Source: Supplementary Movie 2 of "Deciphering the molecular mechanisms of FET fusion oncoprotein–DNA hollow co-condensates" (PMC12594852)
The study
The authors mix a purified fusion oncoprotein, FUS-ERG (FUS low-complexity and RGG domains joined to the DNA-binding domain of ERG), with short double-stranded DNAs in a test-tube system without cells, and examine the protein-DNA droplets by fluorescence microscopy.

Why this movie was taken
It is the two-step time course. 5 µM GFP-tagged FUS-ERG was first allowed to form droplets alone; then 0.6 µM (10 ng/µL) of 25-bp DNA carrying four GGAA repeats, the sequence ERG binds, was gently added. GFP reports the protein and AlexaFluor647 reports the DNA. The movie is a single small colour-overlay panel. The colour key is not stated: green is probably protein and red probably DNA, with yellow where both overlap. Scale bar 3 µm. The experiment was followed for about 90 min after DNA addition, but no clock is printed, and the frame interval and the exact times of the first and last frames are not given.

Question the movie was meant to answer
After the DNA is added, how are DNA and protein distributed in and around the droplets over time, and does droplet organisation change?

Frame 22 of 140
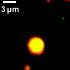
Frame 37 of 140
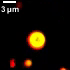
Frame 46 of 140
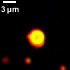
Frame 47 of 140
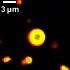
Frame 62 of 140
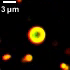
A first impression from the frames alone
A filled FUS-ERG droplet becomes hollow from the inside while its outer size barely changes. Frames show: FUS-ERG fills a wide section early (frames 4-5, from the earlier notes). A dim patch appears at the centre by frames 35-38, is strong at 47, and a dense shell surrounds a dilute core by 73-140. The outer diameter stays nearly constant, and smaller droplets also show dim centres. Established: protein-RNA mixtures can form hollow droplets in other work. Inference: DNA-bound FUS-ERG packs into the shell and draws material from the core. The background does not say that DNA added to preformed droplets should empty their centres. Focus drift explains the temporary refilling at 42-46 but not the trend from 59 to 92.

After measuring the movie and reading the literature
DNA makes filled protein droplets go hollow
In one large FUS-ERG droplet followed after short GGAA-repeat DNA was added, the middle steadily loses protein signal while the outer width hardly changes, which is the effect the authors made this movie to show.

What this movie cannot show comes first. Its early green is clipped, so 'filled' means only 'at or above the display ceiling'. From frames 3-6 to 47-52 the unclipped droplet edge also dims (0.75 to 0.34 of its value), so the first step from full to dim centre could be partly exposure, bleaching or focus. There is no clock, no buffer-only control and one large droplet.

What is seen, in 1 of 1 large droplet, is the later deepening. From frames 47-52 to 121-140 the core falls to 0.58 while the edge stays put (1.14 and 1.01). Uniform dimming cannot do that. The trend survives comparison of frames with similar GFP diameter, although in one size bin it nearly stops after frame 60 (151 to 131). The refill at 39-46 is a focus excursion. Late outer diameter is steady at about 16.0-16.4 px; the earlier 17.5 px is confounded.

'Smaller droplets' must be narrowed: only a touching doublet has interior minima, in six of six late frames sampled; its sharper ring is dim-centred in 60 of 94 frames; the remaining small or clipped droplets show none.

DNA is low at the centre at frame 4, fills the droplet by 22, and is nearly absent from the core by 140. The early dip matches the DNA-coat stage in Fig. 2a(v).

DNA-driven hollowing is the best explanation, but it rests on the paper's figures rather than this movie. Fig. 2a shows discs becoming rings, with roughly ten hollow and at least six filled droplets at 90 min by eye. Droplets given 25-bp random DNA or 306-bp random DNA second stay filled, though the Fig. 2b profile is flat-topped and so may be saturated. That protein moves from core to shell is untested: the shell is clipped, and loss to solution or vacuole formation remains open.

The paper reports the result in its legend, text and Fig. 2a. The nearest outside paper that I opened is PMC8894376, where RNA added to preformed droplets makes them hollow. Nothing is left as new beyond the late outward position of DNA, and the paper's profiles and STED go against reading that as biology.

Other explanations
1. Clipping plus dimming/defocus exposes an already shallow core: for frames 3-47 not excluded (about 0.25 for a substantial part of that step); for frames 47-140 rejected as sole cause (core 0.58, edge 1.0-1.14).
2. Focus drift as whole cause: about 0.05; it clearly drives the 39-46 refill.
3. GFP bleaching as whole cause after 47: about 0.03. Because the ring is clipped, a steady ring value is NOT evidence against bleaching; the unclipped edge is. Red clearly fades or is lost (clipped total 63,000 to 28,000).
4. Light attenuation at the centre: about 0.03; the random-DNA droplets look flat but are clipped.
5. Solvent vacuole/metastable phase separation or loss of protein to solution, rather than packing into the shell: about 0.35. Not excluded; Fig. 2a(iv) includes an irregular, apparently multi-lumen core, and a referee speaks of vacuolisation and metastability. Clipped total GFP falls 60,000 to 47,000, mostly before frame 47 and mixed with focus.

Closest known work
PMC12594852 (source, opened): same experiment and same hollowing; nothing is left as new.
PMC8894376 (opened, passages): nearest outside paper; RNA added to preformed prion/alpha-synuclein droplets turns them vesicle-like and hollow. Same order of addition; differs in RNA, two proteins, charge inversion.
PMC10275875 (opened, passages): vacuoles in DNA droplets; differs in needing an enzyme and in droplet swelling.
PMC13001306 and PMC7935978 (abstracts only): simulated protein-RNA vesicles; FET fusion condensates on DNA.

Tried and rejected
Focus as sole cause. Uniform dimming after frame 47; could not reject it before 47. Repeated frames: none (minimum change 0.53). Mass balance: defeated by clipping. Movie 1 lumen check: unresolved. My first draft argued that a ring near 250 excludes bleaching; that was wrong because 250 is the display ceiling, and it is withdrawn. 'Smaller droplets also show dim centres' narrowed to one touching doublet.

